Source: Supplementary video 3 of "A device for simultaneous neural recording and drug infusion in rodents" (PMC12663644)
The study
The authors built a motorized swivel that carries both a recording cable and a drug infusion line, and tested it in three freely moving rats that could press a lever for intravenous methamphetamine while a miniscope imaged neurons in the nucleus accumbens.

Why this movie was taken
It shows behavior and neural recording together, apparently for one 80 s trial of a 30-trial session. Neurons express the calcium indicator jGCaMP8m (Cre-dependent virus; brighter when calcium rises), imaged through a 1 mm GRIN lens. Top left: overhead camera view of the operant chamber, axes in mm, with tracked head (red), body (green) and other body parts (blue), event labels and overlaid traces not explained in the paper. Top right: 3D reconstruction of the tracked points, from two cameras. Bottom left: miniscope image with green outlines, probably detected cells; scale bar 100 µm. Bottom right: activity by cell number in a 20 s window. The meaning of red cell fill is not stated. Printed clock in seconds.

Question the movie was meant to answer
What does the tethered rat do during a trial, and how does the activity of individual neurons relate to its behavior?

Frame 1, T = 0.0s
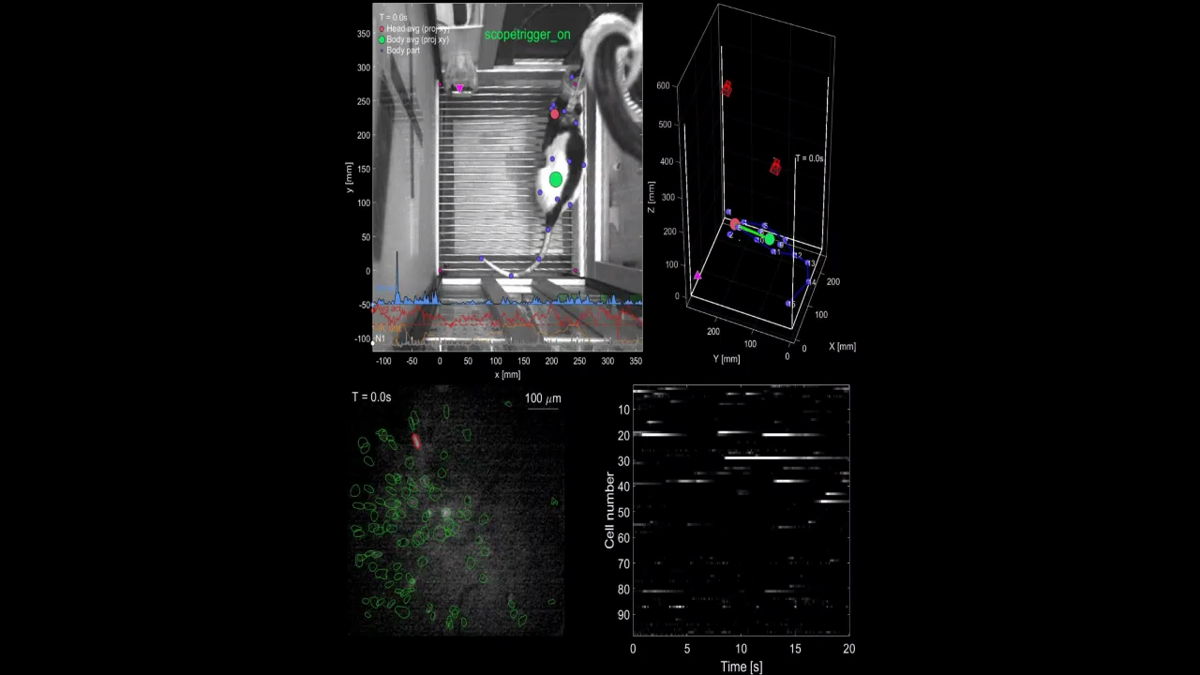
The system is a rat's nucleus accumbens at work while the animal is free to seek a drug. In rodents generally, most accumbens neurons are GABAergic medium spiny neurons. They rest strongly hyperpolarized and fire when convergent cortical, hippocampal, amygdalar and thalamic glutamate inputs drive them together, while midbrain dopamine tunes those inputs. Methamphetamine enters terminals through the dopamine transporter, empties vesicles and reverses the transporter, flooding the nucleus with dopamine and reinforcing the lever press. Spiking admits calcium, which jGCaMP8m reports; which neurons express Cre is not stated here. The trial asks whether particular cells' activity follows the rat's movements and presses.

Recording is just starting ("scopetrigger_on"). The hooded rat stands on all fours along one wall, body extended, head toward a corner and tail curved behind, with no press or infusion evident. The ensemble is sparse: of nearly 100 detected cells, only one is filled, probably marking high activity. The activity panel already shows the full 0–20 s, so it previews what follows: most rows stay dark, while a few, such as cells near 20, 29 and 38, stay bright for seconds. Because jGCaMP8m decays quickly, such bouts probably mean sustained or repeated firing, though signal processing could lengthen them.

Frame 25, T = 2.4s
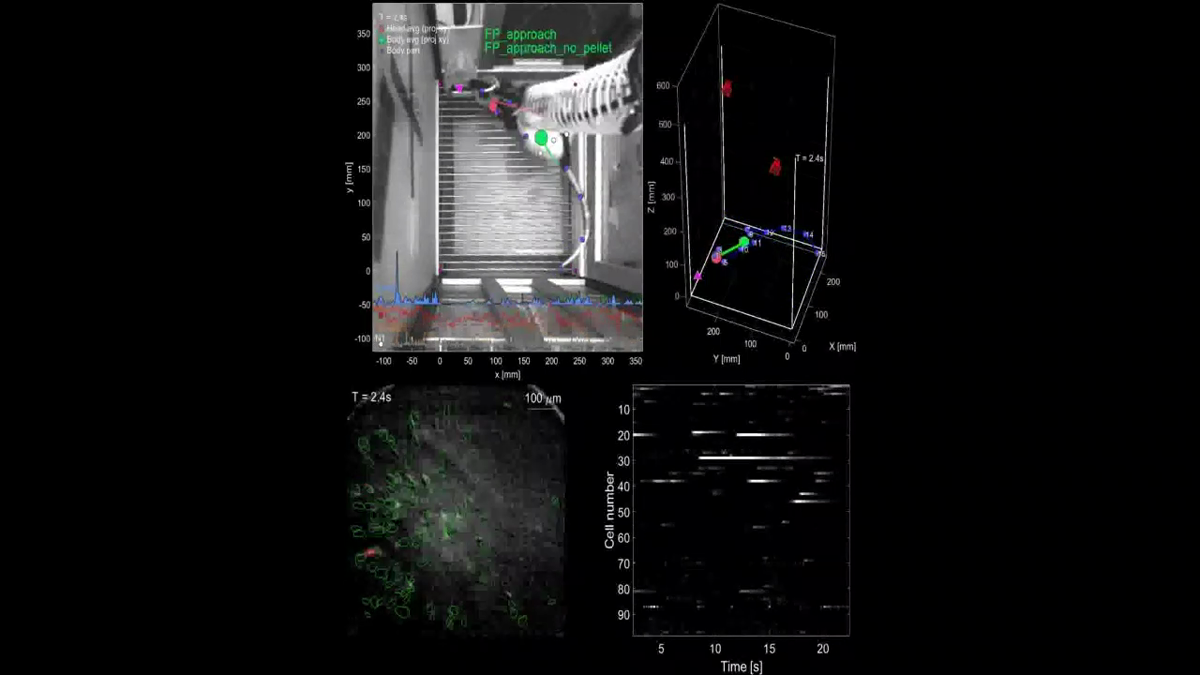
The rat shifts from pausing to approaching a probable food port, and a different small set of accumbens neurons becomes active as it does so. Its head swings out of the corner within the first second while the trunk stays put. After a brief pause it drives forward, head leading and trunk following, into the tagged "FP_approach" ("FP" probably food port). The "no_pellet" tag suggests it is checking without food present, from habit or expectation.

The first filled cell drops out by about 1.2 s as another, at the edge of the field, fills. Two more join briefly during the turn, but only the edge cell persists. It could be cell 20, whose bout spans this time. Its onset follows the head turn but precedes locomotion. In other rodent work, accumbens neurons excited before approach help invigorate it, but one instance cannot separate that from posture or chance. The late whole-field brightening is diffuse and blocky, so I would not read it as recruitment.

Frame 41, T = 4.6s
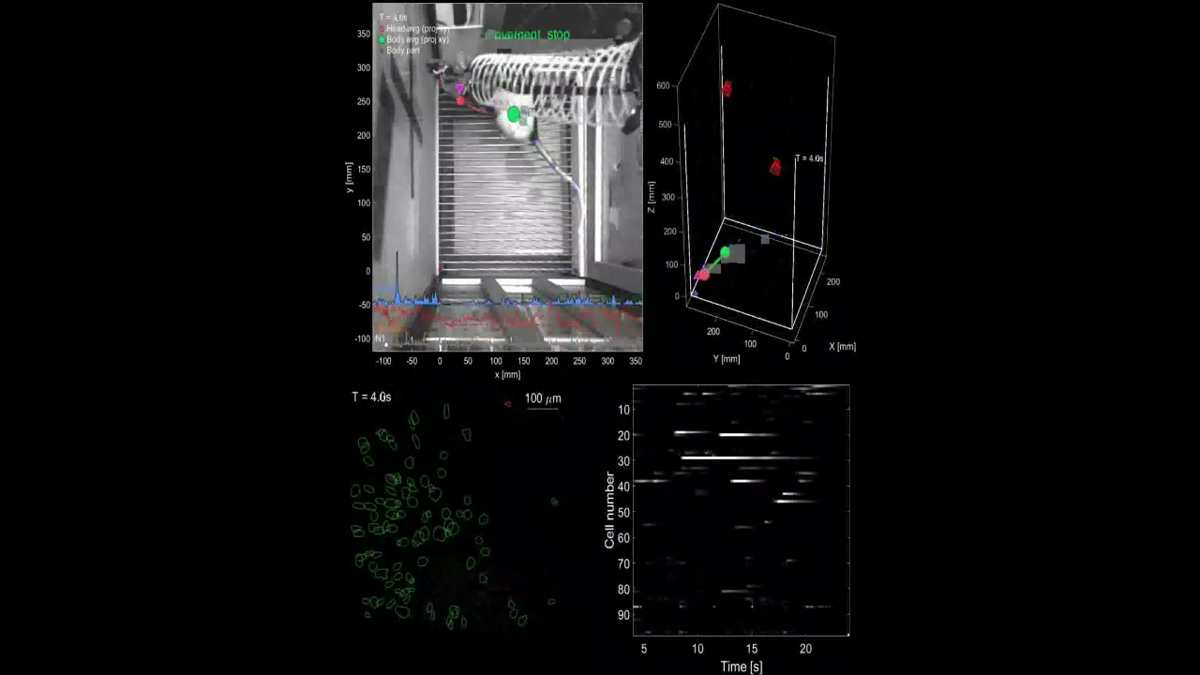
The rat finishes its approach and settles at the probable food port, while the set of active accumbens neurons changes over. Its head reaches the fixed port marker as the trunk advances and the tail straightens behind. It then holds still with its head in the corner, tagged "movement_stop" from about 3.6 s. No pellet or lever press is evident, so this looks more like checking than eating.

The edge cell stays filled through the final advance, a second cell joins briefly near 3.2 s, and both are unfilled by the stop. A small cell at the opposite margin then fills. Cell 38's bout runs from about 3 to 7 s, from arrival into the pause, although I cannot match it to an outline. In other rodent studies, some accumbens neurons fire during approach and others at port entry. This handover fits that pattern, but single bouts cannot establish such tuning. The diffuse brightening has vanished, again arguing against mass recruitment.

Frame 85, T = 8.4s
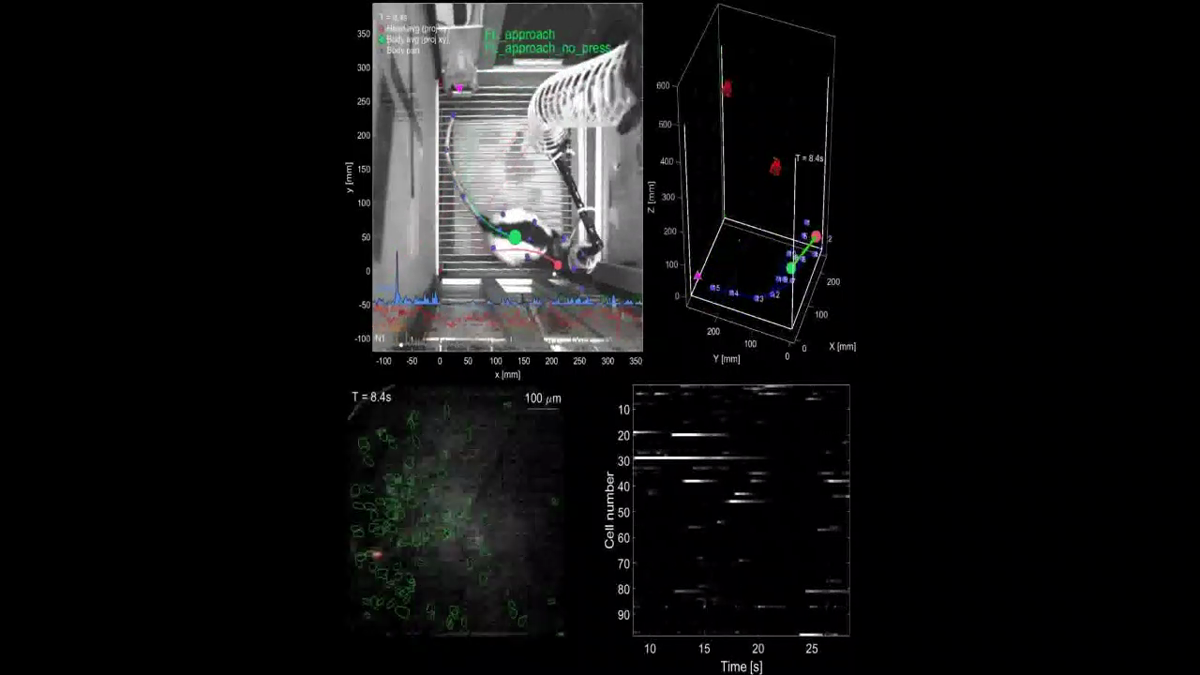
The rat gives up the probable food port and crosses to the far end soon after the houselight comes on, and accumbens activity passes to yet another small set. It makes small movements at the port, "houselight_on" appears by 5.0 s, and from about 6.4 s its head swings back along the side wall, tagged "FP_leave_no_pellet" and briefly "rearing". It runs the chamber's length and along the far end wall, reaching the opposite corner by about 8.2 s. "FL_approach_no_press" suggests a lever visit without a press ("FL" perhaps food lever), so this need not be drug seeking. The delay of more than a second fits a trial cue answered, but does not prove it.

A mid-field cell is filled from about 4.4 to 6.2 s and is probably cell 38, whose bout matches; its activity covers the stay at the port. No cell is clearly filled during the turn. At arrival a marginal cell fills, probably cell 19, whose bout starts near 8 s; cell 29's row starts slightly later and lasts about 12 s. Cue-evoked accumbens excitations predict approach vigor in rats (PMC8376296), but here no obvious burst follows the houselight. The diffuse brightening returns, possibly motion or background.

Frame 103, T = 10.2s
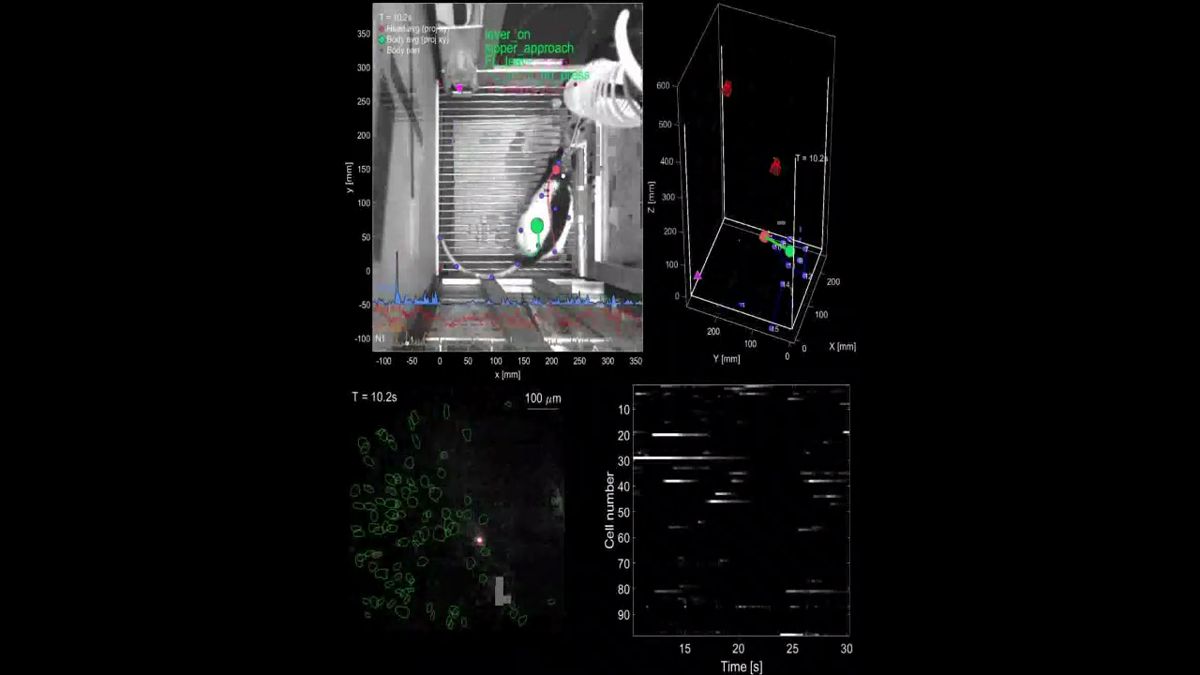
The rat abandons the lever corner without pressing, and one accumbens neuron stays active from the pause into the departure. The animal holds there until about 9.2 s, then swings its head back along the side wall by 9.6 s, folding its trunk before driving forward. "lever_on" appears only by 10.0 s, after the turn began, so lever onset probably did not trigger the turn. If that tag marks lever insertion, no press was possible during this visit.

The marginal cell fades by 10.0 s, while a mid-field cell, a different one from the cell active at the port, lights during the pause and stays bright. It is probably cell 29, the one strongly active row at 10.2 s; that makes the marginal cell more likely cell 19, whose weak bout is ending. Because the mid-field cell's onset precedes both turn and lever, it could reflect action preparation, cue expectation or lasting drive from arrival, but not a response to "lever_on".

"sipper_approach" and a leave tag ending in "no_press" appear with the lever tag as the rat moves up the side wall, so a drinking spout probably sits on that wall.

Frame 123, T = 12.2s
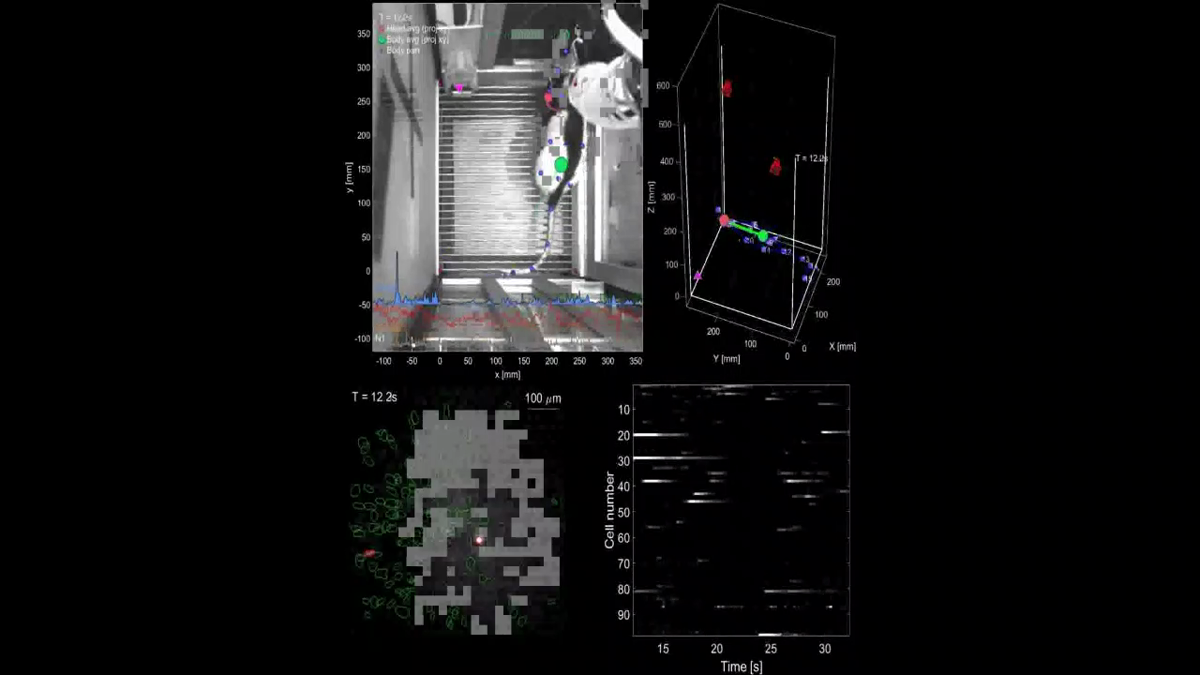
The rat carries its turn through into a fast run back along the side wall, while the accumbens keeps one cell active and adds another as the animal settles. The head and trunk advance quickly from about 10.4 to 11.2 s, then the trunk nearly stops as the head turns away from the side wall near the end wall. This corner lies across from the marked port and at the opposite end from the "FL" site, so the rat is moving away from where the lever was probably just presented. That argues against immediate lever seeking, although the coiled tether partly hides its head.

The mid-field cell stays filled through pause, run and arrival. Its row, probably cell 29, remains bright until about 20 s, which weakens a purely preparatory role and favors sustained input or a lasting motivational state. One marginal cell lights briefly near 10.8 s. A different one is filled by 12.0 s, matching the onset of cell 20's bout, which follows arrival and not "lever_on". Video corruption then masks much of the field, so wider recruitment cannot be judged there.

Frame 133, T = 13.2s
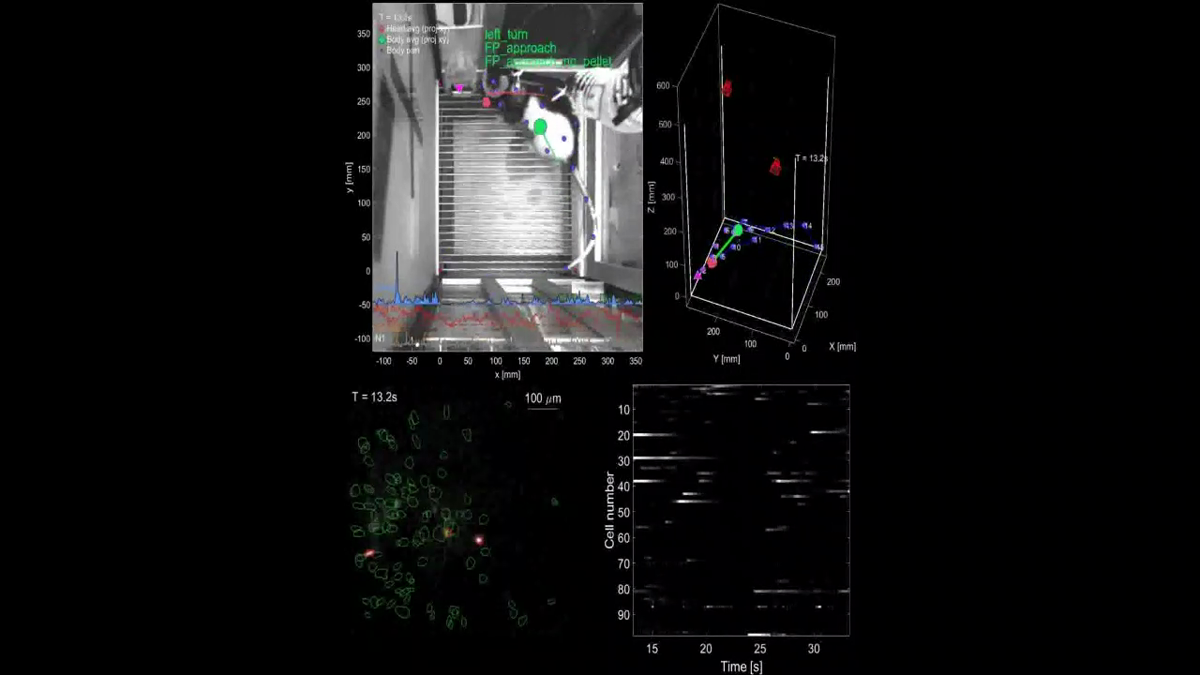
The rat turns away from the end-wall corner and heads for the probable food port, and a third accumbens neuron joins the two already active. It pauses until about 12.4 s, then its head swings sharply toward the port marker by 12.8 s while the hindquarters and tail lag behind. "FP_approach" and "no_pellet" appear by 13.0 s, with no press tagged. This again links "FP" to the marked port and favors a habitual or expectant food check over drug seeking.

The mid-field and marginal cells stay filled through pause and turn, so neither tracks this turn alone. A neighbor of the mid-field cell begins to fill around 13.0 s, matching the start of cell 38's bout. If it is cell 38, that neuron has now fired around two port visits, which hints at tuning to the port or food expectation. Its onset follows the turn, so it probably did not start it. With the video corruption cleared, the field shows no mass recruitment.

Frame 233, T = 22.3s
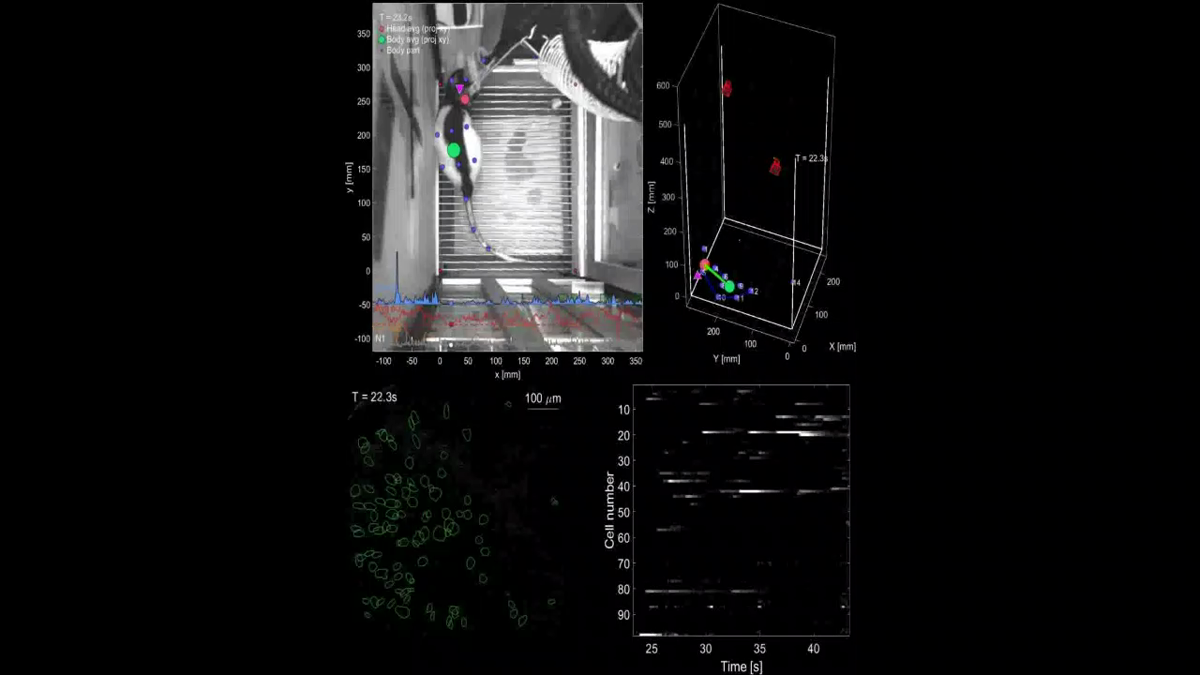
The rat breaks off its port approach, runs to the far corner on the port's own side and rears there, then returns and holds still with its head at the port, while accumbens activity falls nearly silent. It does not stop at the port: by 14.8 s its head has swept past, "FP_leave_no_pellet" appears near 15.0 s, and it runs along the side wall to the corner by about 16.4 s. This is not the lever corner used near 8 s, and no lever tag appears. "right_turn" and "rearing" are tagged near 18.0 s, then "FP_approach_no_pellet" near 18.8 s. By 20.0 s it is back at the port, tagged as stopped.

The earlier trio persists past the turn, but only the mid-field cell, probably 29, is clearly filled at the corner. By 18.0 s two different cells have replaced it, plausibly 43 and 46. At the port, the mid-field cell's neighbor relights faintly, matching cell 38's third bout and strengthening its link to port visits. No cells remain filled during the subsequent stillness. In other rodent studies, many accumbens neurons pause during reward consumption, but eating is unproven here and ordinary sparse activity could explain the quiet.

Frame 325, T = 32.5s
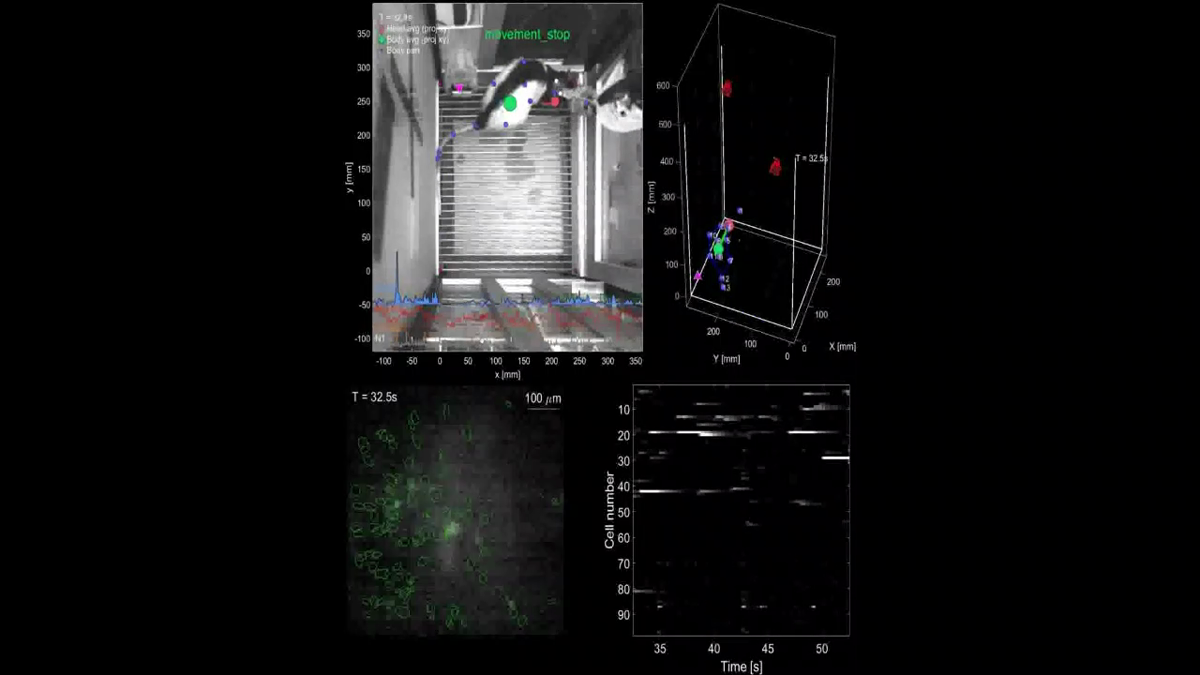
The rat stays at the port until about 26.5 s, then leaves unrewarded and moves unhurriedly along the end wall while accumbens activity restarts in a few cells. Its head swings out by about 28 s, "FP_leave_no_pellet" appears near 28.4 s, the trunk pivots after it, and it halts at the opposite corner, where it also paused at 12 s. The tag makes the long stay waiting or checking, and not eating.

At least three cells are filled near 24.9 s, matching bouts in cells 6, 81 and 98, while posture hardly changes. So port stillness does not itself silence the ensemble, and without a pellet the earlier quiet need not be a consumption pause. The mid-field cell's neighbor, probably cell 38, lights around 26.5 s, long after arrival, so any link is to being at or leaving the port, more than to entry. One cell low in the field flashes near 28.2 s during the turn. A marginal cell, probably 19, is then filled from about 29.6 to 30.7 s, as the rat settles into the corner; it was also filled on arrival at the lever corner near 8 s. The final diffuse brightening comes with few active rows and does not indicate recruitment.

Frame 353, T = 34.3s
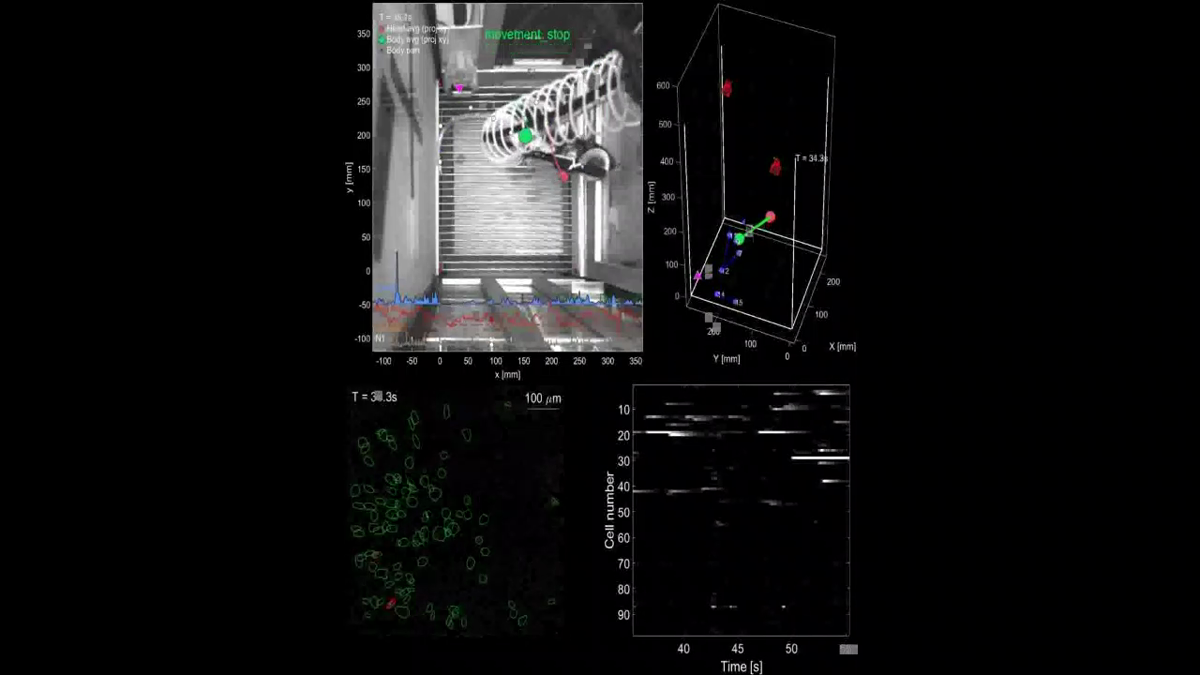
The rat leaves the end-wall corner and swings round to the side wall, probably to a drinking spout, as two accumbens neurons begin sustained bouts. It holds until about 33.9 s, with a brief head movement near 33.3 s. The miniscope-bearing head then sweeps round by 34.5 s and the trunk follows before a stop tag. "sipper_approach" appears near 34.7 s, as its head meets the wall. The head is then only about 80–90 mm up, like its head during quiet standing at the port, so the rat is on all fours and not rearing. Whether it drinks cannot be seen, because the tether hides the body.

A cell low in the field fills by 33.3 s, before the turn, matching cell 42's bout. A marginal cell is filled by 34.1 s, matching cell 19, which starts around 34.0 s, near turn onset. Cell 42 could reflect preparation or the head movement, and cell 19 the turn or arrival at this wall; its earlier bouts also began as the rat reached this side of the chamber. Both rows outlast the turn, so continued input or motivational drive also fits.

